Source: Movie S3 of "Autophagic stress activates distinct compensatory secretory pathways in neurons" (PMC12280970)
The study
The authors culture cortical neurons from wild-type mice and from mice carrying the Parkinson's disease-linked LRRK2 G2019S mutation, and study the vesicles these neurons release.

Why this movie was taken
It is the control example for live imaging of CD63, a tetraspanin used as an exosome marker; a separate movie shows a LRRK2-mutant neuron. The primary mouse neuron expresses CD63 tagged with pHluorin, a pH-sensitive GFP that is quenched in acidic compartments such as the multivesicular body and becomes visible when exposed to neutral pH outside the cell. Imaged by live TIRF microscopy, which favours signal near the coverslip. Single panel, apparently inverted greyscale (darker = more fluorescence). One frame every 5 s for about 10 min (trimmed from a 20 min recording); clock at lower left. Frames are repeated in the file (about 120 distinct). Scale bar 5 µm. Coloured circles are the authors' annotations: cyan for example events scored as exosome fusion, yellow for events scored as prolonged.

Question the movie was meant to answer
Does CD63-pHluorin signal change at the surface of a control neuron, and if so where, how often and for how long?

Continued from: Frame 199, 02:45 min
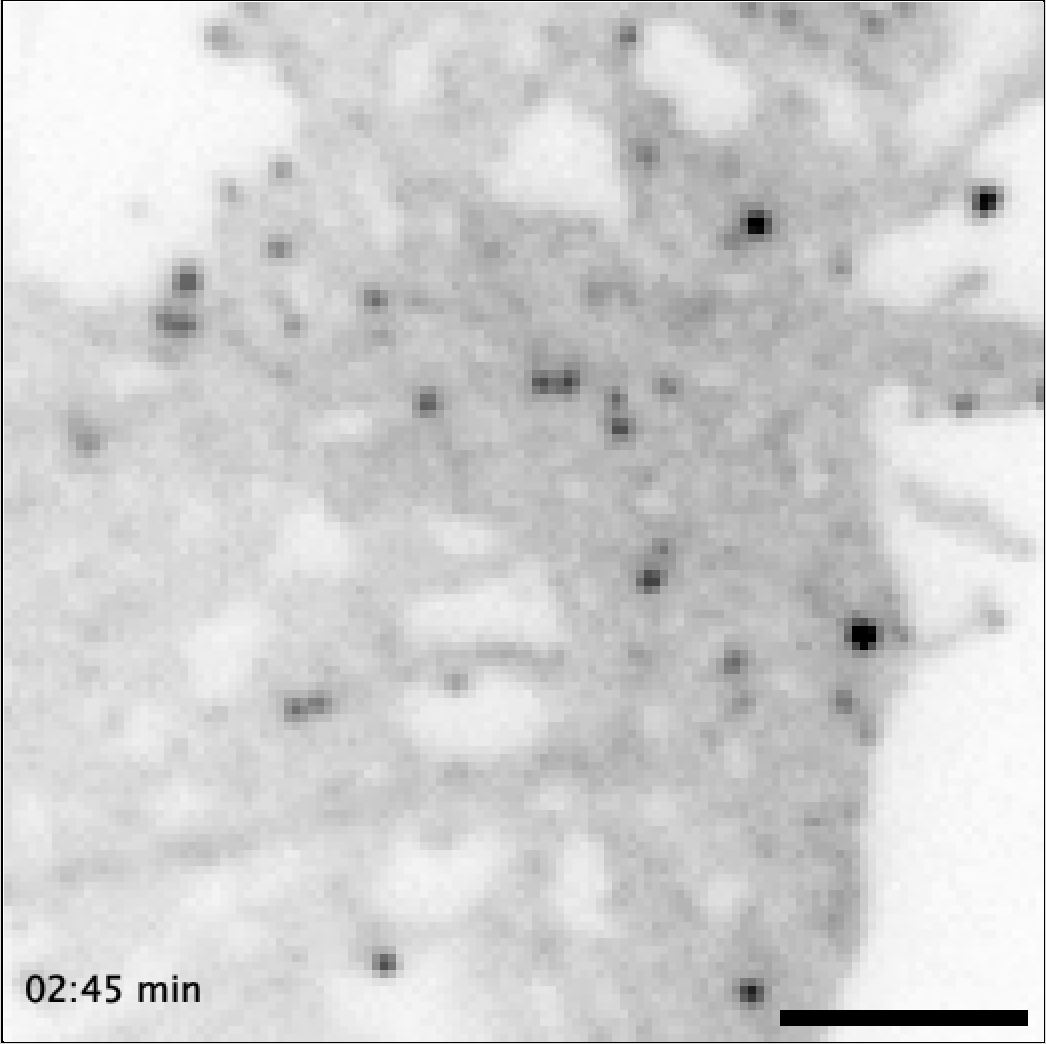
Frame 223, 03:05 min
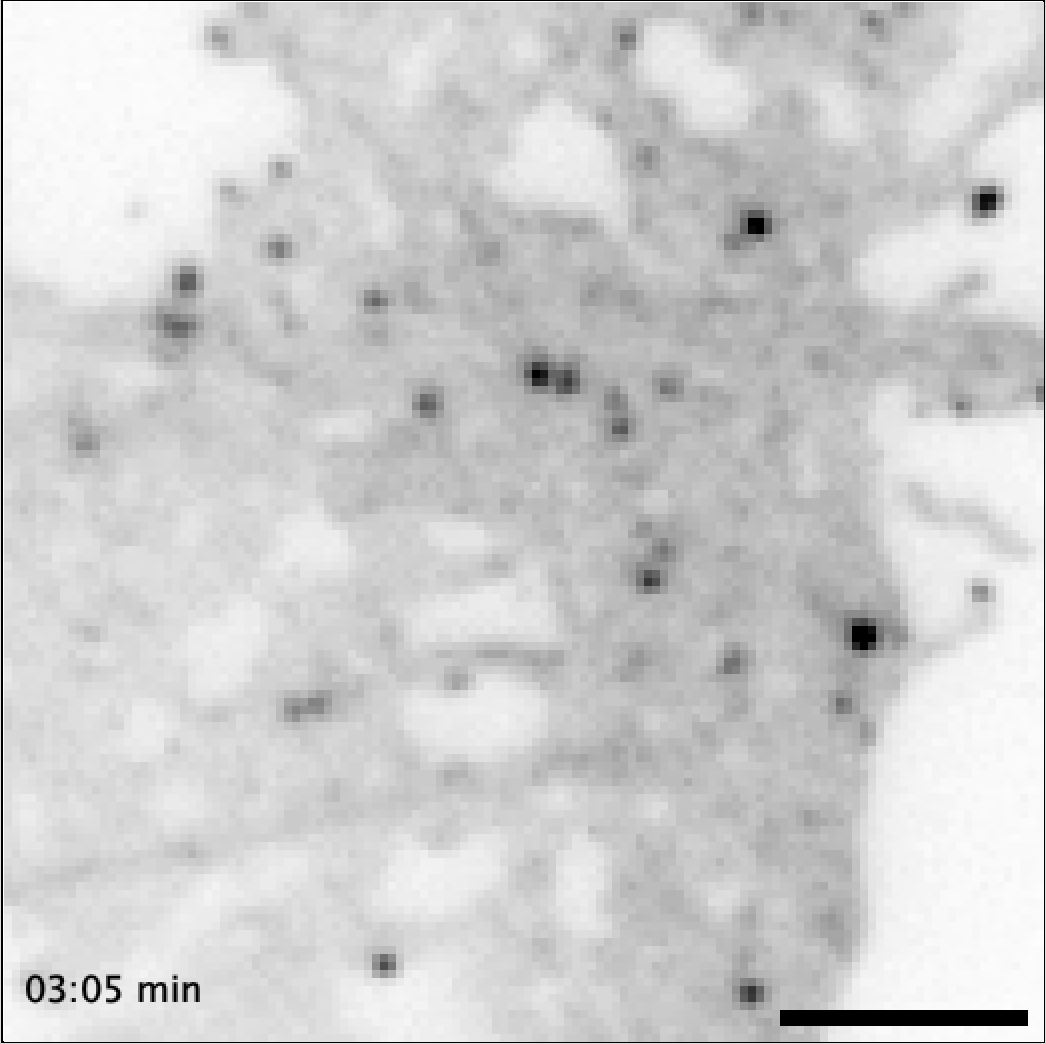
The neuron keeps CD63 at the second candidate site, but its signal rises and falls instead of decaying. In the pair of puncta, both hold at 02:50, both fade to vague spots by 02:55, partly recover at 03:00, and then the left one becomes intense at 03:05 while its partner recovers only moderately. Unclipped puncta elsewhere hold steady, so this is local.

The recovery weakens my earlier idea of exosomes dispersing as two clusters, since departing vesicles should not return to the same place. A near-neutral endosome pair, or CD63 on tethered vesicles, moving in depth through the evanescent field would explain the shared dip. A pore that closes and reopens is possible, but re-acidification would have to be fast. The final rise, mainly in the left punctum and about 1.7-fold in one frame, could also be a fresh neutralisation there; how long it lasts should help.

Beyond the right margin, a weak CD63 spot moves about 0.65 µm along the thin process by 02:50, to its free end, stays there and brightens at 03:05. Transport at roughly 0.13 µm/s or movement of the process itself explains the shift; the brightening is too weak and recent to read as fusion.

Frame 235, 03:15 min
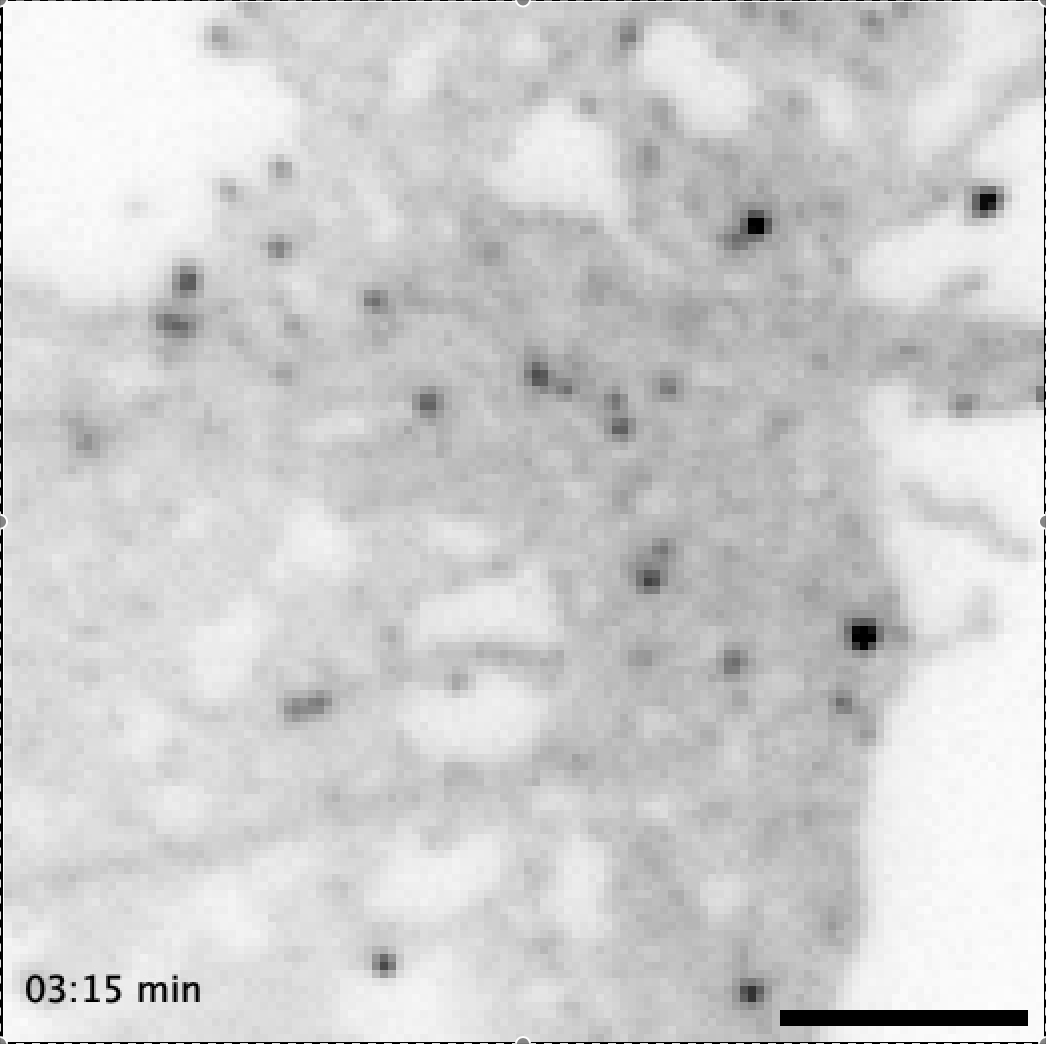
The neuron does not sustain the CD63 rise at the second probable fusion site. The intense left punctum falls within 5 s to about the level of its partner by 03:10. By 03:15 it regains a little signal while the partner shrinks to a faint spot still linked to it by weak signal. Brighter puncta elsewhere stay steady, so the loss is local.

The fall, with no visible spreading halo, gives little support to a fresh MVB fusion at 03:05, although a small, fast release between frames could look similar. Unequal, reversible changes in two spots that keep roughly their places fit two CD63 structures, perhaps near-neutral endosomes or tethered vesicle clusters, each moving in depth through the evanescent field. The partner's dimming could also be partial re-acidification or lost cargo.

The weak CD63 spot beside the right-margin process is gone by 03:10, consistent with transport out of the evanescent field. No new flare appears.

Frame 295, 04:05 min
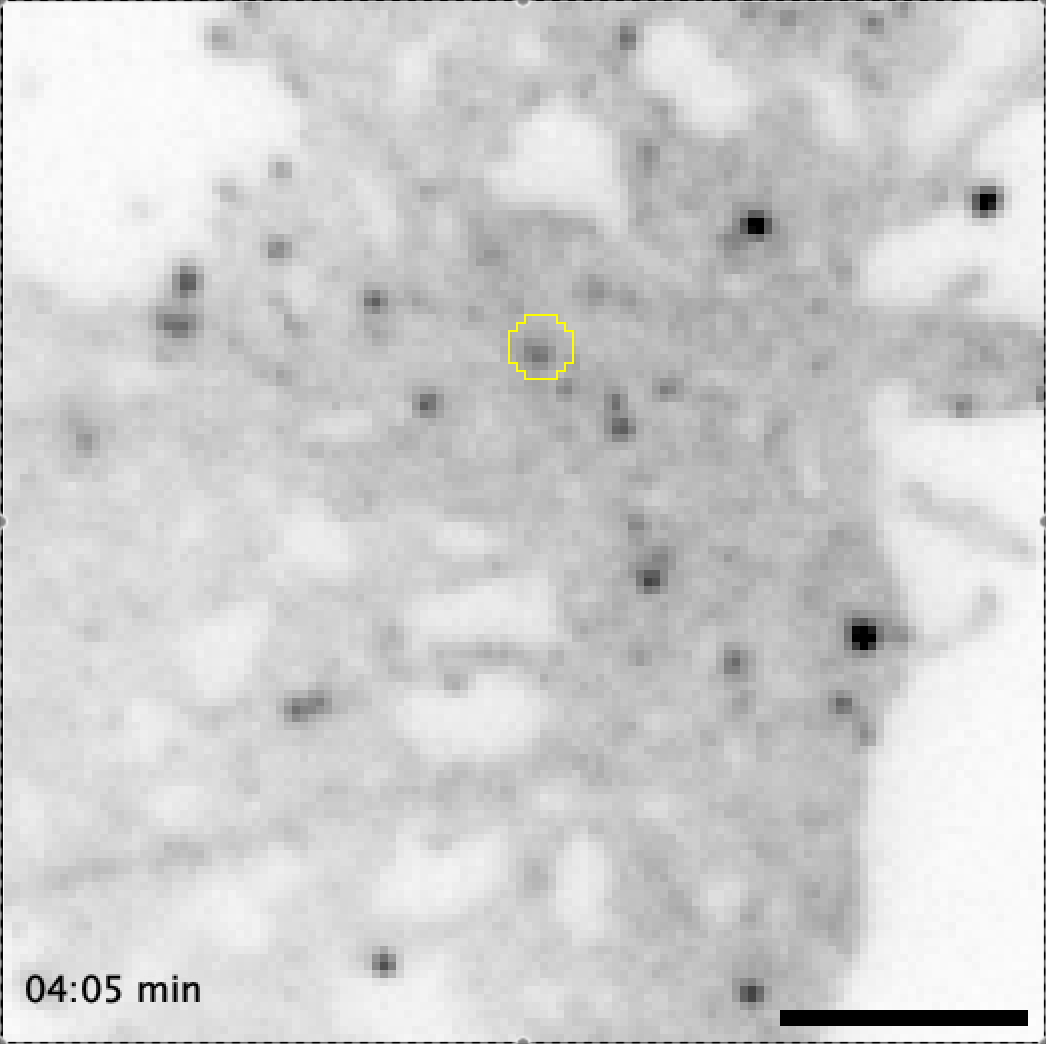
The neuron probably fuses an MVB at this restless site. By 03:20 the pair has faded, and a moderate spot lies about 0.65 µm above it, where CD63 flared at 02:40; by 03:25 that spot is gone and two faint spots mark the pair's place. At 03:30 both double within one frame, the left becoming intense. The authors score this as exosome fusion. Abrupt neutralisation explains the rise, but CD63 was already visible at about half that level and two spots rose together, so a near-neutral endosome pair moving into the evanescent field remains possible.

The left spot stays intense through 03:40, then falls to about 60% by 03:45. The right one, over the first probable fusion site, returns to its peak at 03:55, before both drop sharply at 04:00. The whole signal thus lasts about 30 s, well short of the first event. Loss of released vesicles, retrieval or re-acidification would fit; no halo separates them.

Just above, in the area scored as prolonged, a weak CD63 spot emerges by 03:35 and remains through 04:05. It sits where CD63 appeared at 02:15, 02:40 and 03:20, so it may be a resident structure seen again, perhaps held vesicles or a docked endosome, and not necessarily cargo from this flare.

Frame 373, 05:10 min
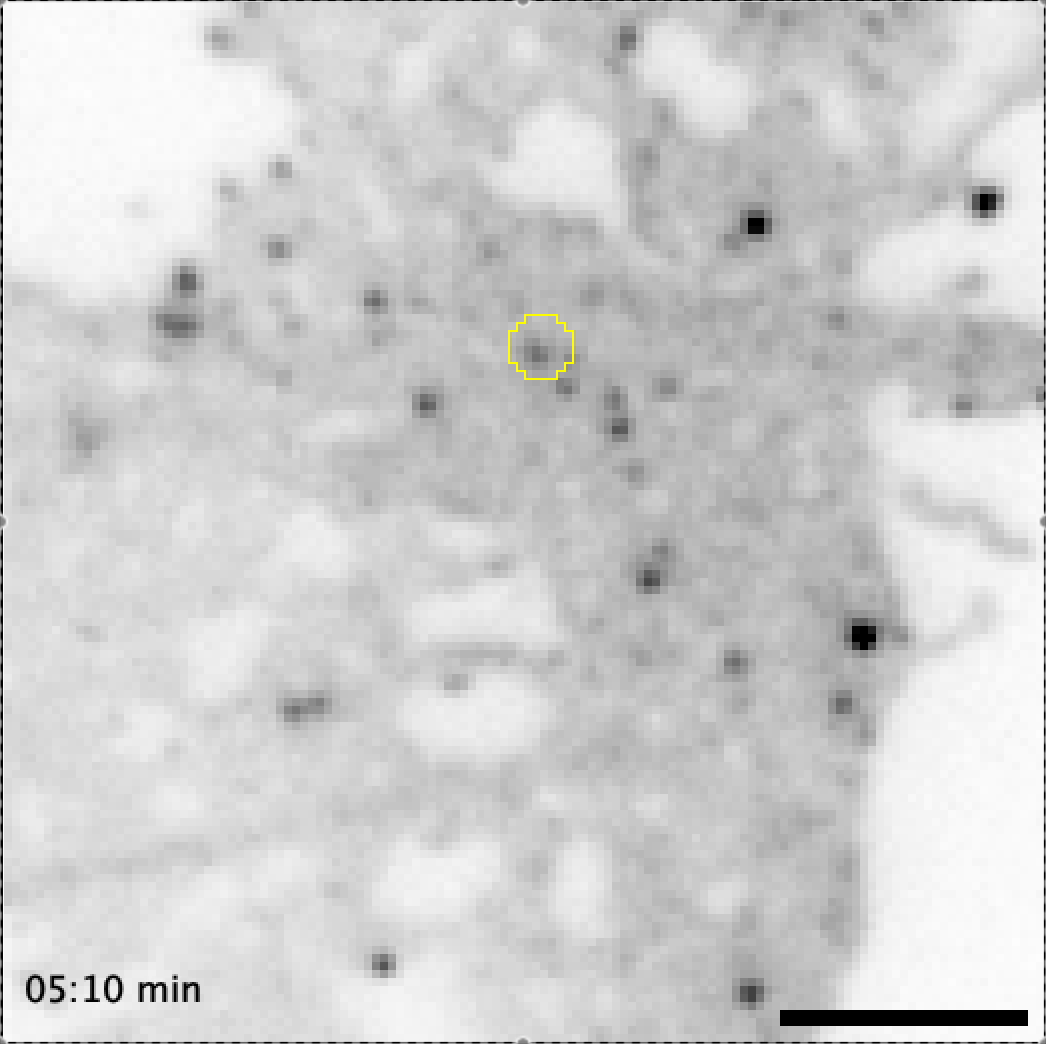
The neuron shows no new MVB fusion in these 65 s. Instead, it keeps a weak CD63 spot in the area scored as prolonged. The spot dims, rises slightly and briefly elongates at 04:35, but by 05:10 it is in almost the same place and about as bright as at 04:05, 95 s after it emerged at 03:35. A second, fainter punctum also persists just below it, over the first probable fusion site, where CD63 was near membrane level at 02:25. The flare at 03:30 has therefore probably left a small residue there.

This lack of progressive decay fits CD63 held at the membrane, perhaps as tethered exosomes or a clustered patch. CD63 diffusing freely from an open fusion site should have dispersed by now. A docked, near-neutral endosome would also persist, with small depth movements explaining the flicker. Persistence alone therefore does not show slow release.

Lower in the adherent area, a faint CD63 spot near a stable punctum is lost by 04:10. Another appears about 1 µm below a pair of puncta at 04:40, and a weak companion beside the stable punctum is seen at 04:30 and again from about 04:55; both remain at 05:10. Their low intensity suggests endosome trafficking, though small fusions are not excluded.

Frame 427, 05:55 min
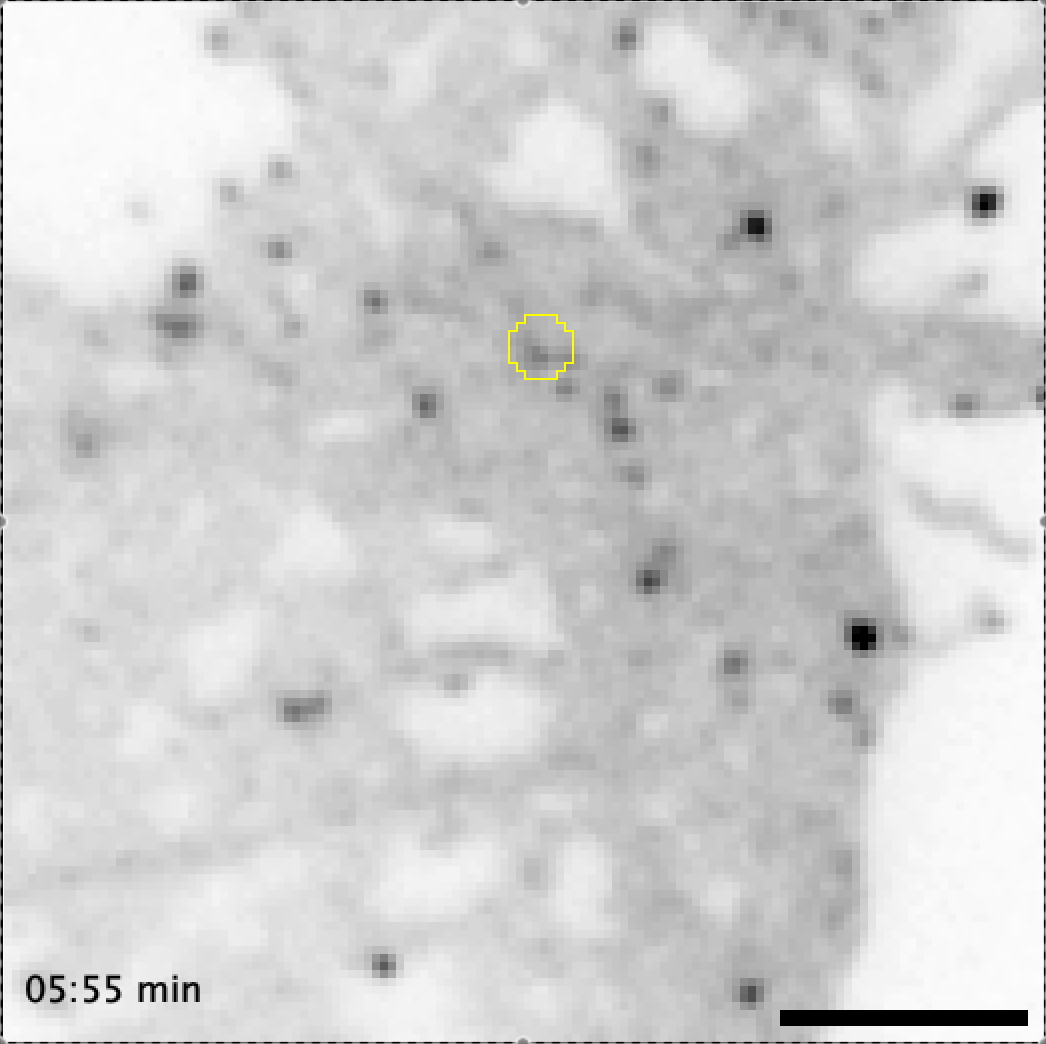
The neuron shows no new MVB fusion in these 45 s and still holds weak CD63 in the area scored as prolonged. The spot dims at 05:30, recovers by 05:40, broadens at 05:45 and is weaker at 05:55, with faint signal toward a neighbouring punctum. These changes are hardly larger than its earlier flicker, so the broadening is not good evidence of spreading cargo. CD63 has now lasted 2 min 20 s since it emerged at 03:35, without steady decay. That further favours a confined structure over freely diffusing membrane protein, but still does not separate tethered exosomes from a docked, near-neutral endosome.

To the right of the central puncta, a faint CD63 spot is seen at 05:10 and 05:15, is missing at 05:20, and one lies about 1 µm away at 05:25 before it is lost by 05:30. If it is one structure, this fits an endosome travelling near the membrane and dipping in and out of the evanescent field, rather than release at a fixed site; two endosomes would look the same. The brightest puncta persist, so the neuron's stable CD63 pool is little changed.

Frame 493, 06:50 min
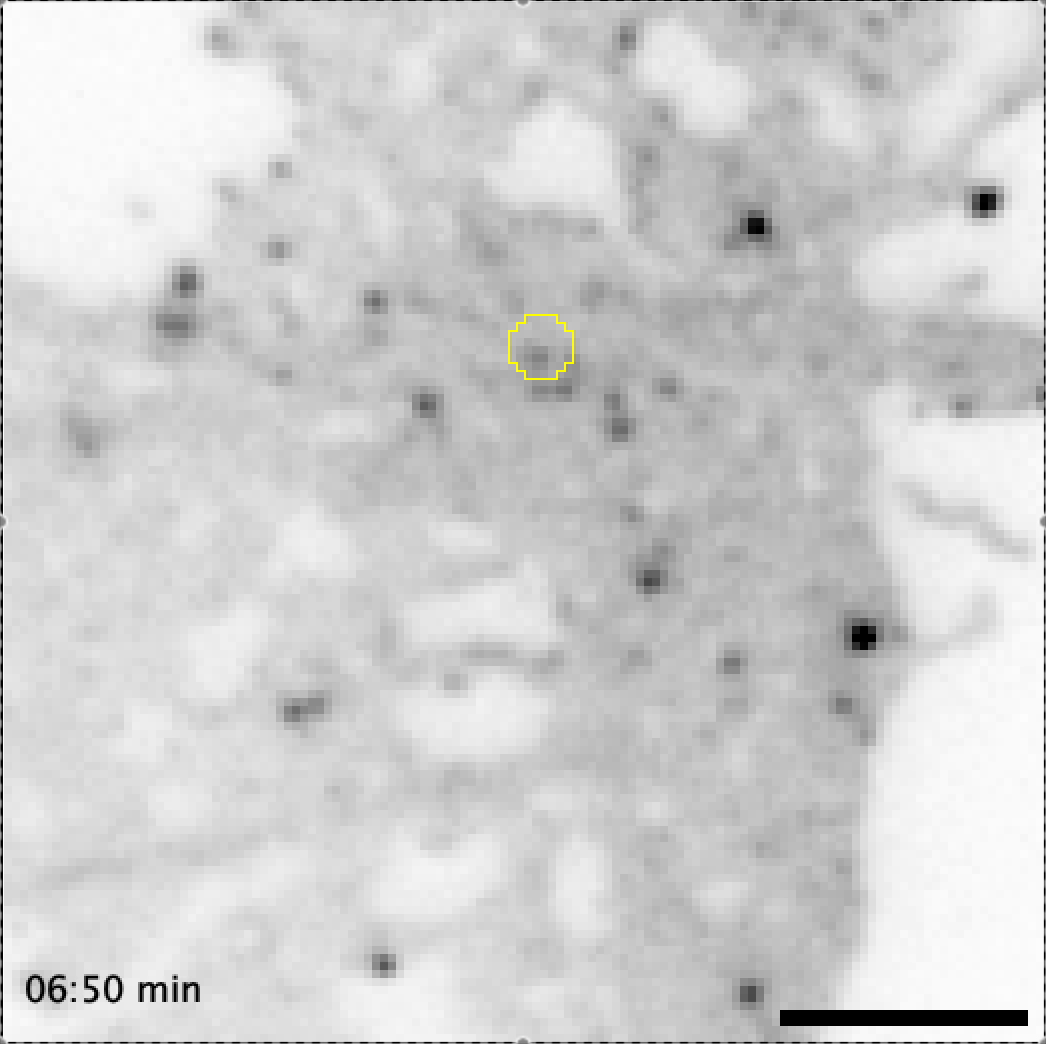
The neuron still shows no clear MVB fusion: no abrupt, intense CD63 flare appears in these 55 s. Weak CD63 in the area scored as prolonged flickers but remains at 06:50, now 3 min 15 s after it emerged, so it still behaves as a confined pool, whether tethered exosomes or a docked, near-neutral endosome. Faint signal broadens beside the neighbouring punctum just below at 06:10 to 06:15, fades by 06:25, and returns around 06:35 and 06:45 to 06:50. It lies where the 03:30 flare stood but is far weaker. A haze that comes and goes in place suggests a CD63 structure moving in depth or gathering there again, not cargo spreading after release.

The faint CD63 spot below the central pair keeps its place until about 06:15, then lies about 0.8 µm further along by 06:30 and stays there, sharpest at 06:40. If this is one structure, it moved in one short bout at roughly 0.05 µm/s between long pauses, as a tethered endosome might. A faint spot lay at that second place at 04:05 too, so two separate endosomes could look the same.

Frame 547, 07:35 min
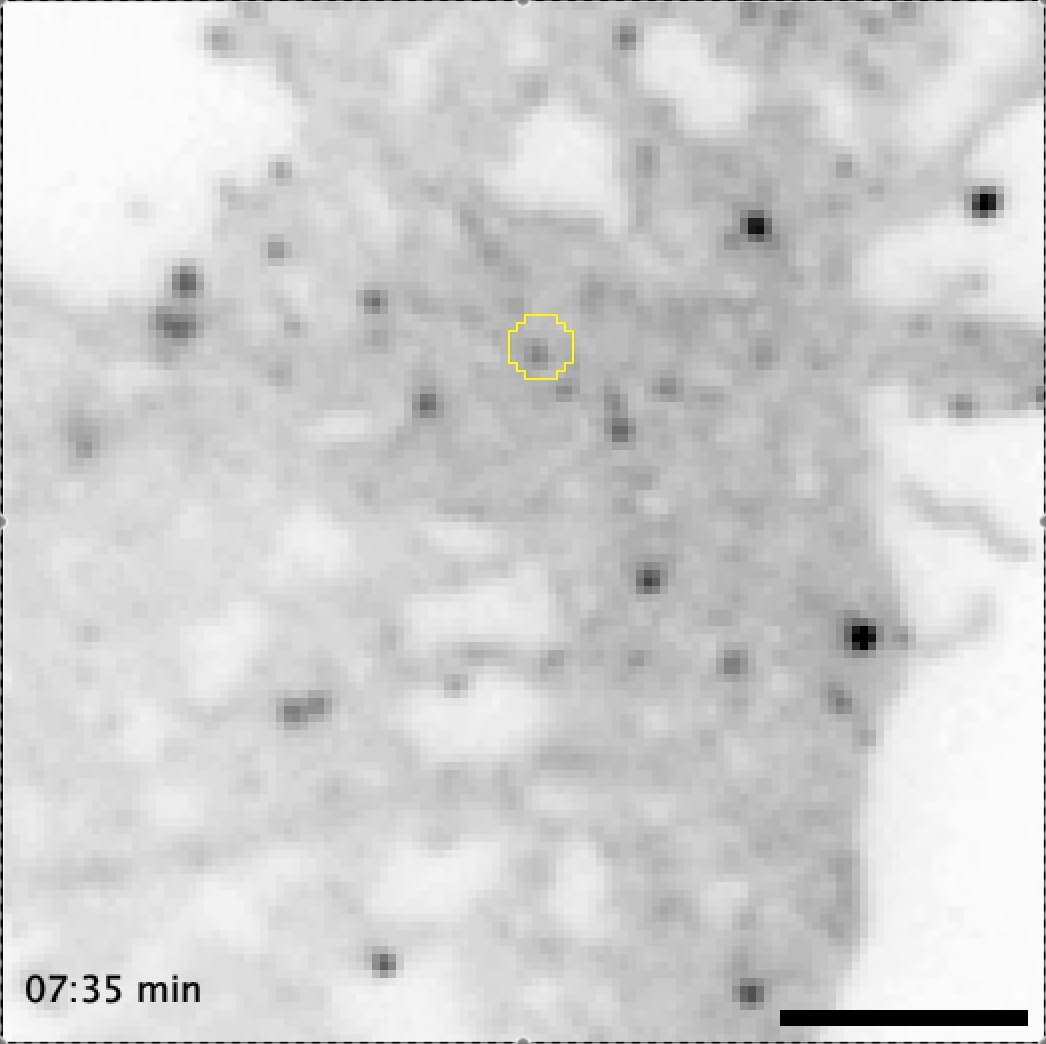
The neuron again shows no abrupt CD63 flare, so it gives no evidence of a new MVB fusion in these 45 s. It still holds weak CD63 in the area scored as prolonged, flickering but nearly unmoved, now 4 min after it emerged. Such long confinement makes simple diffusion within the plasma membrane unlikely, but tethered exosomes and a docked, near-neutral endosome remain equally possible. The broad signal beside the punctum just below weakens, partly returns at 07:10 to 07:15 and is mostly gone by 07:25, while the punctum remains. That fits reversible local CD63 movement rather than spreading cargo.

To the right of the intense upper punctum, a faint CD63 spot is visible at 07:00 and advances in one direction through 07:05 and 07:10, about 0.8 µm in 10 s. A still fainter spot lies 1 µm further on at 07:15, and none is seen by 07:20. If it is one structure, its pace of roughly 0.1 µm/s fits an endosome travelling along the membrane and leaving the evanescent field. The faint spot below the central pair also fades by 07:20, consistent with its earlier trafficking reading.

